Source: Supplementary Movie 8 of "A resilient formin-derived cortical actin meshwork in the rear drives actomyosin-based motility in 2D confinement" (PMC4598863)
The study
The authors ask which actin assembly factors help build the cell cortex in migrating Dictyostelium amoebae. Formins are proteins that nucleate and elongate unbranched actin filaments. They disrupted the gene for one of them, formin A (forA), in the AX2 wild-type strain and compared cell behaviour on open glass and in flat, confined spaces.

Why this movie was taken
It is part of the comparison of random migration in 2D confinement. Growth-phase cells were sandwiched between glass and a 0.17 mm sheet of 2% agar in buffer and left 90 min to adapt before filming. Left panel: wild type (WT). Right panel: forA- knockout. Phase contrast, 10x objective, no fluorescent marker. Coloured lines with red numbers are overlaid tracks of single cells; whole paths appear already drawn in the first frame. The clock (min:s) runs from 00:00 to 30:00 over 121 frames, so about 15 s apart if evenly spaced. Scale bar 10 µm according to the caption.

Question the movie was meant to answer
How do wild-type and forA- cells move when compressed under agar, and does their migration differ?

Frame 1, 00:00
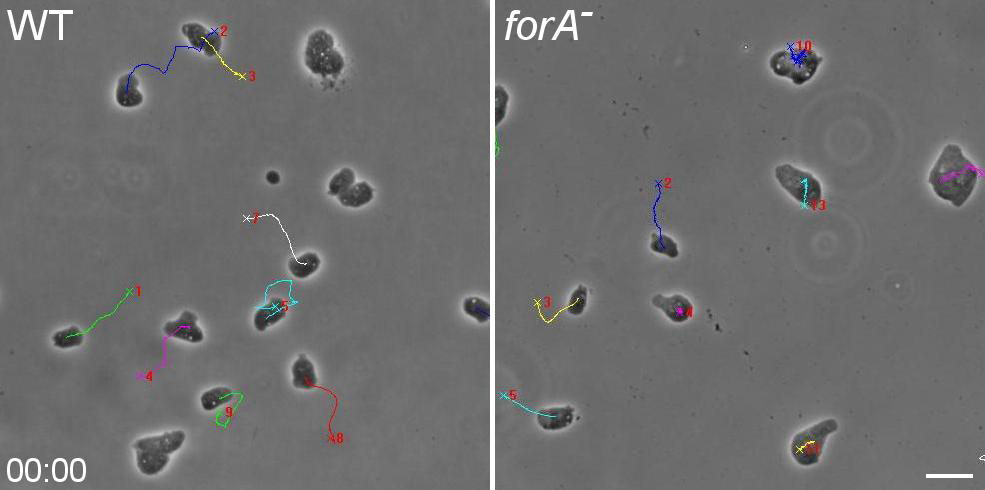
Each Dictyostelium amoeba moves by coupling actin assembly at its front to a contractile cortex along its flanks and rear. From other work, Arp2/3 builds branched actin that pushes pseudopods out, while cortical filaments bound to the membrane and pulled by myosin II retract the rear and resist pressure-driven blebs. Formins such as ForA could supply the unbranched filaments of that cortex. The agar squeezes the cells, so a weakened cortex should have more trouble holding one front and one back. Growth-phase cells are not yet signalling to each other with cAMP, so they wander at random.

After 90 minutes of adaptation, both strains are attached, and many cells are already polarized: several wild-type cells are compact ovals, while one has a broad lobe that is probably a pseudopod. Some forA- cells are similarly compact, but others look flatter and paler or extend a blunt, wide projection. One frame cannot tell a pseudopod from a bleb, and shapes vary in both panels.

The cells sit at the unmarked ends of the drawn tracks, so these probably show journeys still to come. Most wild-type paths lead well away from the cell, whereas several forA- paths stay within a cell length, although others travel. That hints at less effective displacement without ForA, to be tested as the cells move.

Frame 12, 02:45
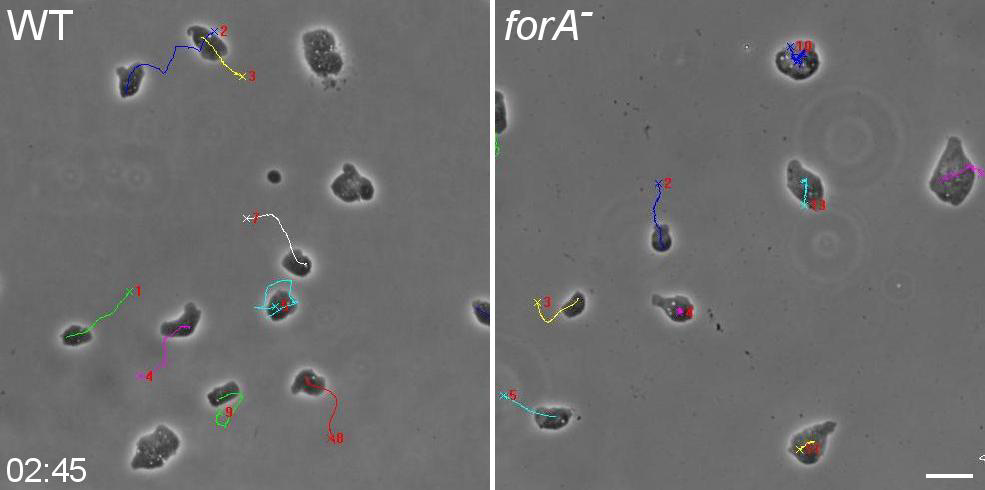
Wild-type cells turn protrusion into slow, directed steps, each a fraction of a cell length: cells 1 and 7 advance along their paths toward the marked ends, supporting the reading that the drawn lines show future travel. Cell 8 replaces its upright shape with a broader, lobed outline as it shifts, probably because new pseudopods compete while the old end retracts. Wild-type cell 4 stretches into a bent shape whose lobe points away from its coming path, so that lobe may be a losing pseudopod or trailing end rather than the front.

Some forA- cells also advance: cells 2, 3 and 5 creep along their tracks, and cell 2 rounds up. Thus ForA is not required for movement itself. Cell 4 keeps its blunt projection with almost no displacement, and the large lowest cell's projection narrows. Blebs usually expand within seconds, so such long-lived projections are better explained as stalled protrusions or slowly retracting rears, perhaps from poor cortical contraction. The interval is too short to compare the strains.

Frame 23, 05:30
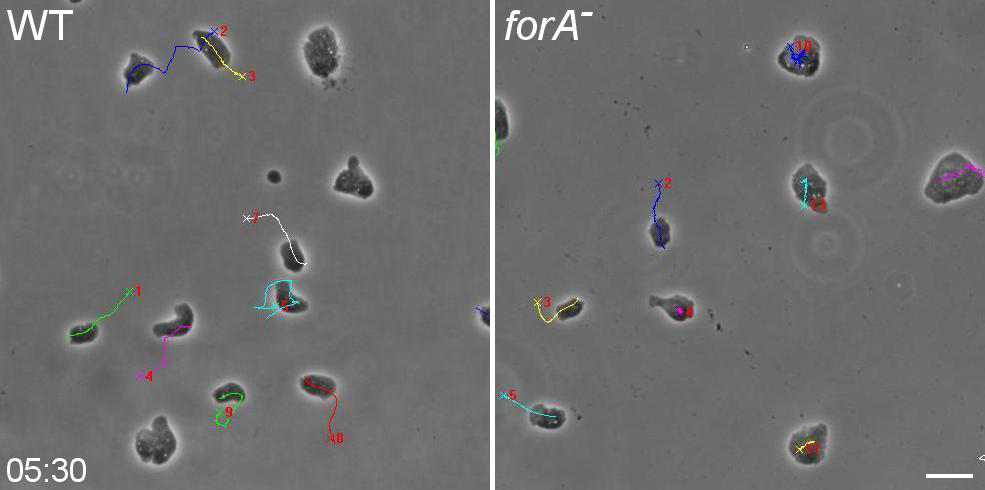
Wild-type cells are settling contests between protrusions. Cell 8 draws in its side lobe within about a minute and becomes a smooth oval aligned with its coming path, as expected when one front wins and the cortex contracts elsewhere. Cell 7 elongates and advances, and cell 1 and the upper-left cell also creep forward. Not all resolve: cell 4 stays bent, and the cell just below cell 7 changes from a compact shape to an angular one with two arms, probably rival pseudopods.

Among forA- cells, the lowest one gradually absorbs its projection, and the large cell at the far side loses its tall apex and broadens, both with little net displacement. Retraction therefore works without ForA, but here it reshapes the body more than it moves it. Cell 4 keeps its projection, now narrower at the neck, which fits a poorly retracted tail or a stalled protrusion. Cells 2, 3 and 5 make small advances. Because wild-type cell 4 is also slow to resolve, persistent projections alone do not separate the strains.

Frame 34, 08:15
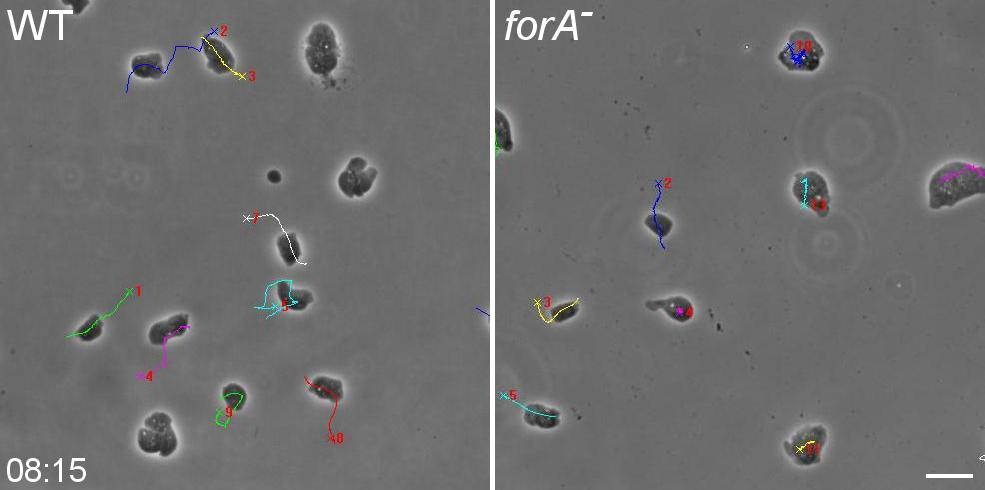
Wild-type cells are now retracting losing ends and turning their bodies onto one axis. Cell 4 gradually draws in its bent lobe and straightens as its body shifts toward its path, so the lobe was most likely a slow rear. Cell 1 swings into line with its track, cell 9 rounds up from a crescent before tapering, and cells 2, 7 and 8 advance a fraction of a length. Cell 5 keeps both arms, so its fronts are still competing.

Without ForA, cell 2 matches those steps and cells 3 and 5 creep more slowly, so some mutants still coordinate front and rear. Cell 10 spreads a broad, pale lobe from its compact body and edges toward it, as behind a flattened front. Cell 4 instead thins its projection into a tail behind a rounded body that hardly moves: probably cytoplasm is squeezed out without the tip detaching, through weak contraction or firm adhesion. The large far cell flattens into a broad arc whose outer part passes out of view, so its travel cannot be judged. Among the large wild-type cells without tracks, the one nearest cell 9 shifts almost as far as cell 1 while the one at the top stays put, so size alone does not decide who moves.

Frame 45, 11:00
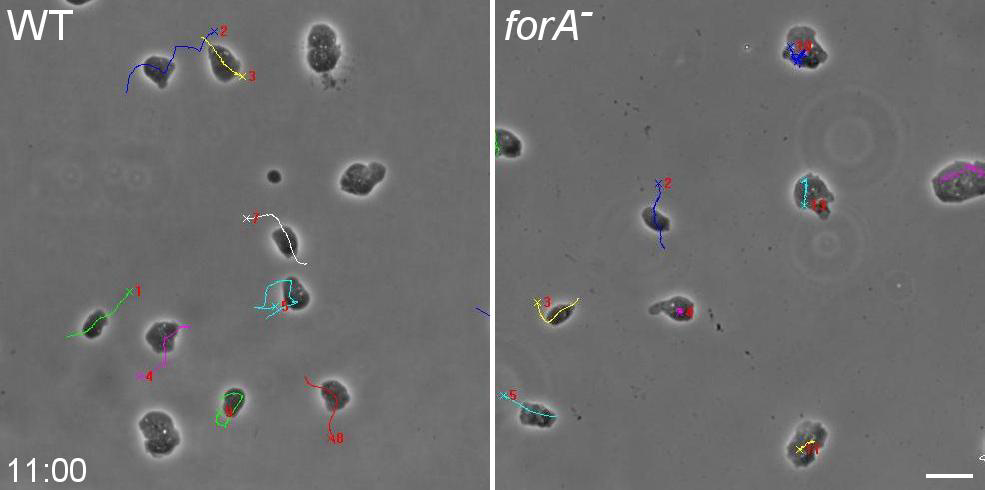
Wild-type cells keep resolving competing ends into a single axis. Cell 5 gradually withdraws its side arm while the body lengthens toward the upward leg of its path, as if one front now dominates and the cortex contracts around the loser. Cell 4 absorbs the last of its bent lobe and shifts along its track, strengthening the reading of that lobe as a slow rear. Cell 8 moves around the bend in its path, and cell 1 advances. The large cloverleaf cell beyond cell 7 merges several lobes into a longer body and moves as far as cell 1, so a many-lobed cell can still make headway.

Among forA- cells, 2, 3, 5 and 10 each cover about the same distance as wild-type cell 1, but only about half that of wild-type cells 2, 3 and 8. Cell 10 follows its broad, pale lobe while its darker body turns angular behind it. Cell 4's tail thickens slightly rather than detaching, with its body nearly in place. The large far cell, partly out of view, draws in its trailing corner and rounds that side, so its cortex can still contract. In this interval these mutants seem to lack pace more than the ability to hold one front, though the cause remains uncertain.

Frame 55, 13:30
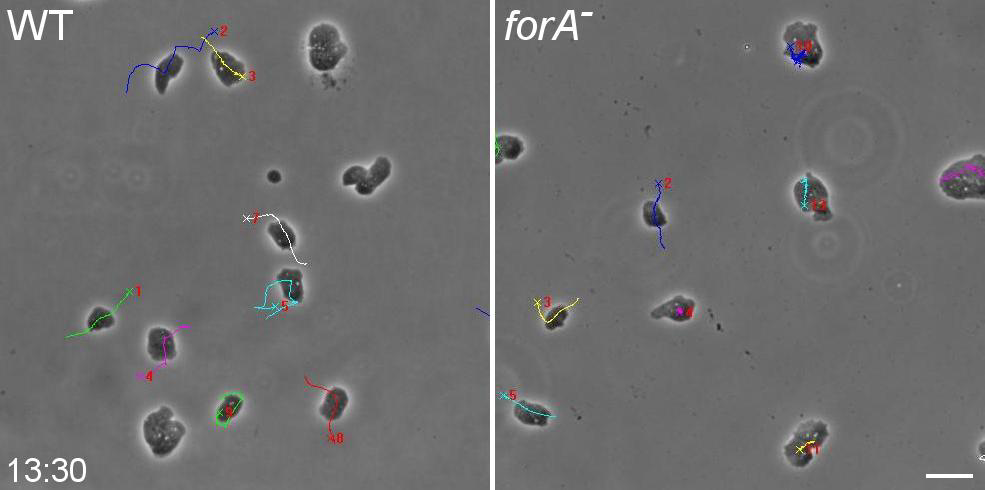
Wild-type cells keep turning protrusion into displacement, although some still have more than one competing front. Cell 2 stretches from a compact body with a short tail into a slender, oblique shape as it advances, probably because its front moves ahead before its rear lets go. Cell 5 shifts toward the upper bend of its path and broadens its leading end, while cells 4, 7, 8 and 9 move a fraction of a length. The untracked cell beyond cell 7 bends into two lobes around a deepening cleft, yet still shifts toward the outer lobe about as far as cell 3 moves.

Without ForA, cells 2, 3 and 5 make small advances. Cell 10 moves as much, behind its widening pale lobe, and the large far cell pulls its rear toward the edge of the view, so both are crawling slowly rather than only changing shape. Cell 4's thin, necked projection fills out into a broad wedge while its body stays put. Cytoplasm has probably flowed back into it, which weakens the earlier reading of a tail being emptied and favours a stalled extension with unsettled polarity. Cell 11 lengthens with little net travel, and cell 13 keeps a short, kinked tail. Slow cells in both panels still prevent a firm comparison.

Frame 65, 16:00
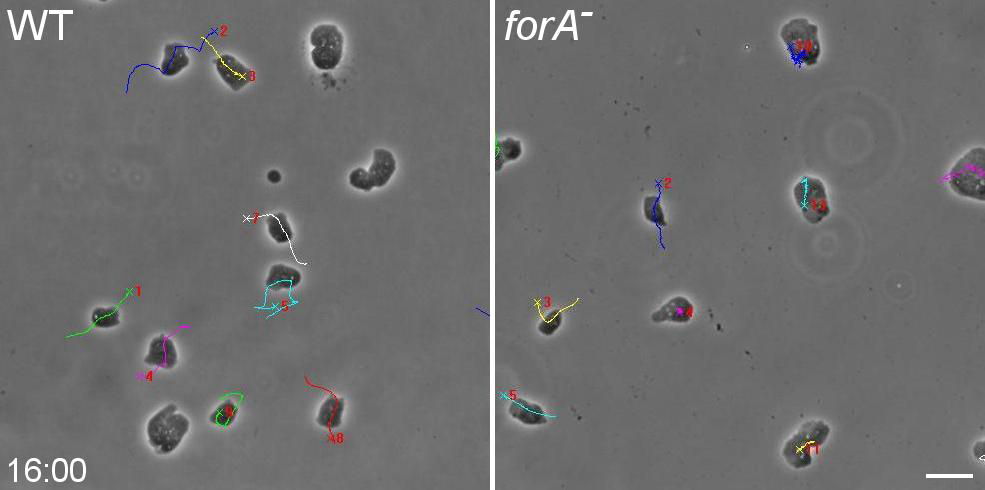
Wild-type cells are finishing steps by retracting their rears. Cell 2, slender at 13:30, pulls in its trailing end and becomes compact further along its path, supporting the idea that its front had moved ahead of a lagging rear. Cell 5 turns by reshaping: it first widens its leading end, then withdraws the narrow part behind within about a minute, leaving its body across the bend, probably as actin assembly shifts to one flank and myosin II contracts the old rear. Cell 4 narrows behind and advances. The cleft, untracked cell enlarges its outer lobe until it holds about two-thirds of the body, and shifts toward it, so that front may now be winning, although the smaller lobe remains.

Without ForA, cell 13 absorbs its short, kinked tail and cell 3 takes a step at least as long as wild-type cell 1's, so rear retraction still works. Cell 5 creeps, cell 10 edges on behind its broad lobe, and the large far cell draws its rear further toward the edge of the view. Cell 4 narrows its projection again while its body rounds up in place, suggesting cytoplasm moves back and forth without establishing a stable front.

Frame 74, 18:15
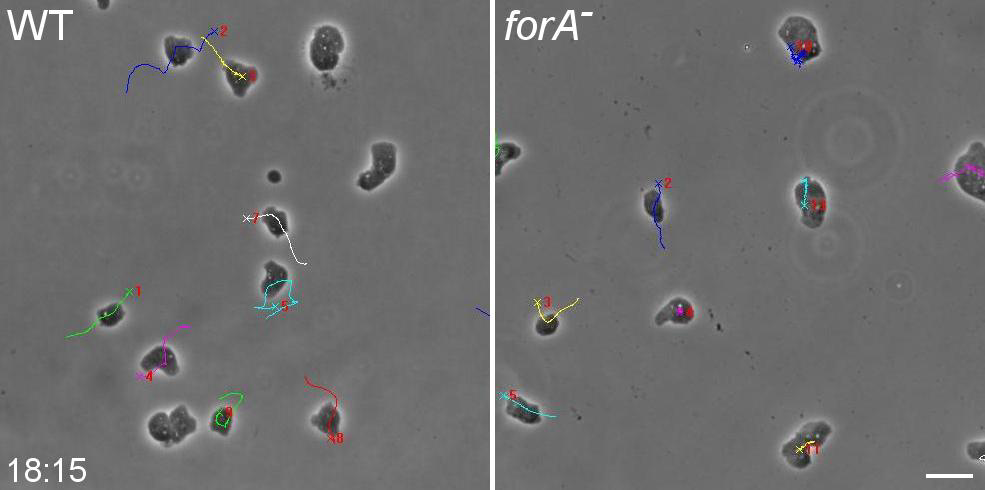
Wild-type cells keep changing direction by withdrawing one flank while another side leads. Cell 5, lying across its bend at 16:00, draws in its trailing side and narrows onto the next leg of its path over about a minute, probably as myosin II contracts that flank while actin assembly persists at the new front. The cleft cell beyond cell 7 draws out into a smoother, curved body as it advances, but its smaller, darker lobe persists behind a shallow notch, so neither end has been absorbed. Cell 7 reaches its bend, cells 2 and 4 advance, and cell 8 pushes out a side lobe off its path.

The large untracked wild-type cell nearest cell 9 deepens a slit into a cleft between two broad lobes, still touching. Diverging fronts, early cytokinesis or two pressed cells would all look like this.

Without ForA, cells 2, 3 and 5 creep, and the large far cell keeps withdrawing its rear toward the edge of the view. Cell 4 bends its projection and cell 10 widens its far end with little displacement, again reshaping more than travelling.

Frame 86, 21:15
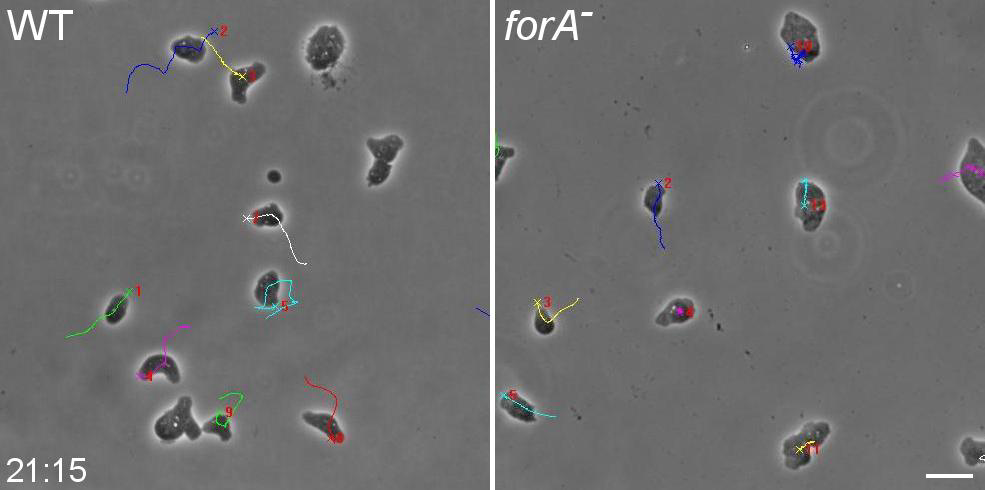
Wild-type cells are still reopening competitions between ends, even as others settle theirs. The large untracked cell fills in its cleft within about a minute, then slowly extends two arms from the merged body, one reaching toward cell 9. The cleft therefore probably lay within one cell, and early cytokinesis or two pressed cells now look unlikely there. Cell 8's off-path lobe narrows into a tail as the body points toward its marked end, so that side probably lost its actin-driven protrusion and became the rear. Cell 4 bends into a crescent, its trailing end lagging as it inches ahead. Cell 3 becomes Y-shaped, while cells 1, 2 and 7 advance. The curved cell beyond cell 7 tightens its notch into a waist between the same two lobes, the outer one widening at its tip; a lagging rear, rival fronts, cytokinesis or two adhering cells remain possible.

Without ForA, cells 2, 3 and 5 creep, cell 2 nearly as far as wild-type cell 1. Cell 4 fills out its neck while staying put, and cell 10 barely shifts. The large far cell, now mostly out of view, regrows a pointed apex on the side that can be seen. In cells 4 and 10, retraction and protrusion continue but yield little net movement.

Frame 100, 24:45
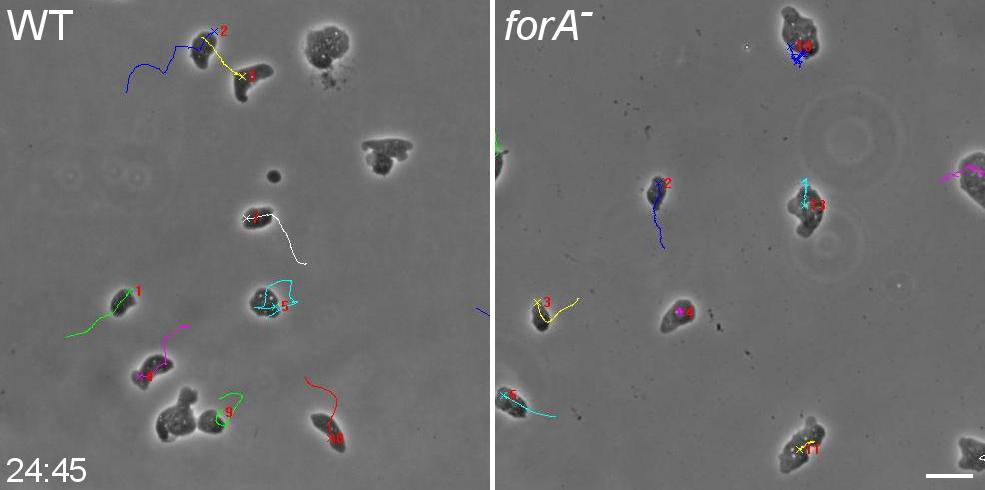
Wild-type cells are retracting lagging rears and consolidating single bodies, though one is pulled two ways. Cell 4 holds its crescent until about 23:30, then draws in its trailing arm within roughly a minute and straightens along its path, as expected if rear adhesions release and myosin II contraction takes over. Cell 8 shortens its tail, cell 9 absorbs its projection and rounds up, and cells 1, 2 and 7 advance. Cell 3 instead drives two long arms apart into a V, as two fronts of similar strength would. The pinched cell beyond cell 7 spreads its upper body into two opposed arms while its darker lower body tucks beneath them to form a T. The junction broadens rather than tightening, which fits rival fronts, but two bodies can still be told apart. The large untracked cell withdraws its arm from cell 9, then touches it again.

Without ForA, cell 2 nears its marked end with a step almost as long as wild-type cell 1's, and cells 3 and 5 follow. Cell 4 smooths into a wedge in place. Cell 13 grows a side lobe while shifting slightly along its path, and the large far cell loses its apex again. Cell 11 lengthens and pushes a small, pale bud from one end over about a minute; at this resolution it could be a bleb or a thin pseudopod.

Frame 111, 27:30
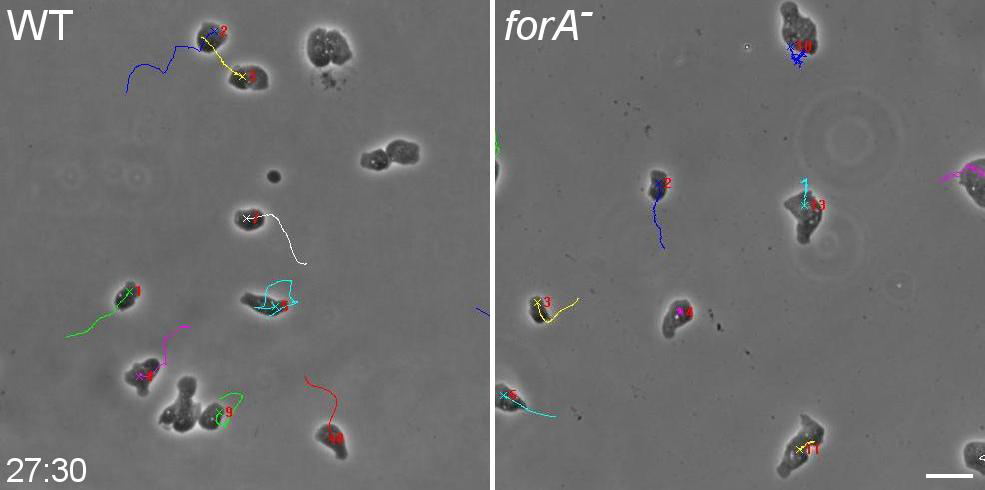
A wild-type cell is splitting into two bodies, or two cells that lay together are parting: beyond cell 7, the upper body pulls in its two arms by 25:45 and swings round until it lies end to end with the smaller, darker body. Their junction shrinks to about half its width between 25:30 and 26:15 and then stays narrow. Neither body rounds up, as a cell in mitosis usually would, so traction-driven fission or cells sliding apart fits at least as well as ordinary division. In other work, multinucleate Dictyostelium pull themselves apart on a surface even in interphase [PMC5735089]. The large cell at the top develops a cleft too, but that alone does not show division.

Other wild-type cells keep repolarizing. Cell 3 absorbs its downward arm within about a minute and stays put; cell 5 sends out one end, which then thins, probably as that side loses its drive. Cell 4 shortens, then grows small new lobes. Cells 1, 2 and 7 keep their usual pace.

Without ForA, cells 2 and 3 also keep theirs. Cell 13 becomes angular around a narrower projection while its body shifts nearly as far as theirs. Cell 4 thins and bends its projection again and cell 11 broadens one end, both nearly in place.

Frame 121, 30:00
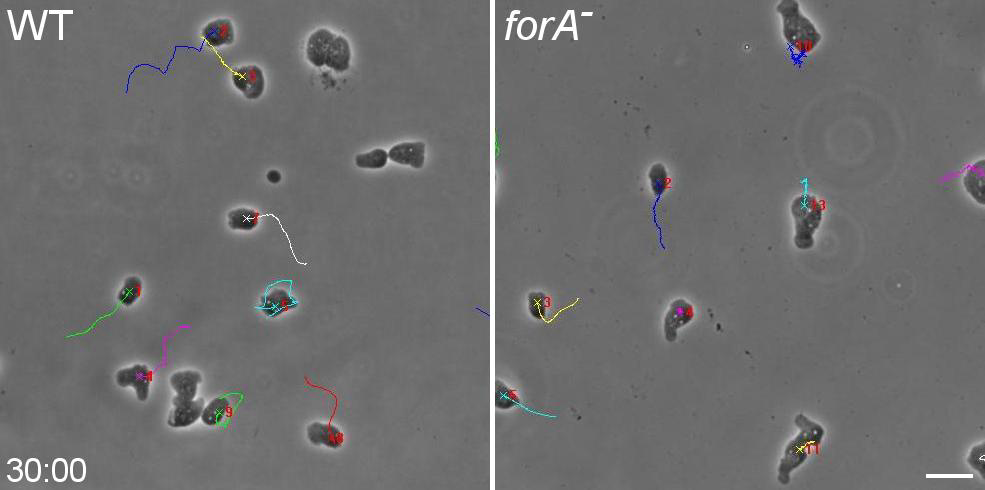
The two wild-type bodies beyond cell 7 are nearing separation: they draw out along one axis, the larger flaring at its far end, until only a narrow point of contact is left. In adherent Dictyostelium, traction by the two halves helps final separation; without labelled nuclei, division, fission and two touching cells remain possible. The top cell's cleft shallows instead. Cell 5 pulls in its thinned end and becomes compact by 30:00, as expected for a losing side contracted by myosin II. Cell 8 reverses: it draws in the tapered end that had been leading and shifts back the other way. Cell 9's neighbour broadens its upper arm, so it is now hourglass-shaped.

Without ForA, cell 13 absorbs its side corner while still creeping along its path, and cell 11 thins and bends in place.

Tracked cells now sit at or near their marked ends. Six of eight wild-type cells ended well over a body length from their starts, and 5 and 9 looped back. Of the forA- cells, 2, 3 and 5 also moved more than a length, 10 and 13 most of one, and 4 and 11 less than half. Over the film the mutants covered on average about half the wild-type path, without obviously more winding routes. This favours slower crawling without ForA; cortex strength and blebbing were not resolved here.

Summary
Under agar, each amoeba moves by letting one protrusion win while its contractile cortex withdraws the others. Wild-type cells did this slowly and repeatedly. Cell 4's bent lobe was absorbed between 08:15 and 11:00, and cell 4 later straightened from a crescent after 23:30. Cell 5 turned by withdrawing a flank around 16:00 and again by 18:15, looping back near its start, as did cell 9; cell 8 reversed after 27:30. Two of the three large, untracked wild-type cells also travelled more than their own length, while the one at the top stayed put. One of the travellers, beyond cell 7, drew apart into two unequal bodies by 30:00.

Without ForA, cells 2, 3 and 5 coordinated front and rear well enough to travel more than a length. Cells 10 and 13 crawled most of a length, cell 10 behind a broad, pale lobe, and the large far cell crawled largely out of view. Cell 4 kept one projection that thinned by 08:15, filled out by 13:30 and bent by 30:00, almost in place, and cell 11 mainly changed shape. Protrusion and retraction therefore persist without ForA, but carry the cells forward more slowly.

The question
Yes, migration differs, mainly in speed. Over 30 minutes the eight tracked wild-type cells covered about 2.3 to 4 lengths of a typical small cell, and the seven mutants that stayed mostly in view about 0.5 to 2.3, on average roughly half as much. For mutants 5 and 10 these are minimum values, because they partly left the view. Mutant paths were about as straight as wild-type ones (median net-to-path ratio near 0.85 in both), so the movie gives no sign that they lose direction more often; the two wild-type cells that looped had the most winding paths. The sample is small and the cells vary: mutant 2 nearly matched wild-type cells 1 and 3, and the top wild-type cell moved less than most mutants.

The movie does not show why mutants are slower. In other work ForA, with two related formins, gathers at the rear of migrating Dictyostelium, where actomyosin tension is high [PMC11524191]. In companion movies of single confined cells, myosin II lines the rear of both strains, and bulges form beyond the myosin-rich rear of the mutant. Pale buds on mutant cells such as 11 could be similar blebs, but neither the resolution nor the 15 s interval settles it. The companion movie on open glass shows mutants travelling freely, so the slowing probably depends on confinement.

One caution concerns scale. If the bar were 10 µm, the smaller cells would cover only about 20 to 30 square µm, whereas confined cells in the companion movies cover about 240. The bar is therefore more likely 25 µm, as in the companion movie of confined myosin-null cells, and distances are given here in cell lengths.

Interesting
First, size does not simply explain slow movement. Two large wild-type cells moved as far as many small ones, and small mutant 4 hardly moved. Large cells may be multinucleate with several fronts, but comparing size-matched, mononucleate cells with nuclear staining is needed.

Second, mutant 4's projection repeatedly thins and refills. Cytoplasm may shuttle through a neck whose tip stays attached, without polarity becoming fixed. The shape change is clear, but the cause is a guess from one cell. Actin, myosin II and adhesion reporters, plus ForA re-expression, would test it.

Third, the two bodies beyond cell 7 were already distinguishable by about 18:45, the upper one paler. They kept roughly their sizes while the upper one spread opposed arms, then parted to a point contact by 30:00 without rounding up. Traction-driven fission of a multinucleate cell, slow cytokinesis or two adhering cells would all fit. Histone and myosin II reporters, with longer filming, would distinguish these.

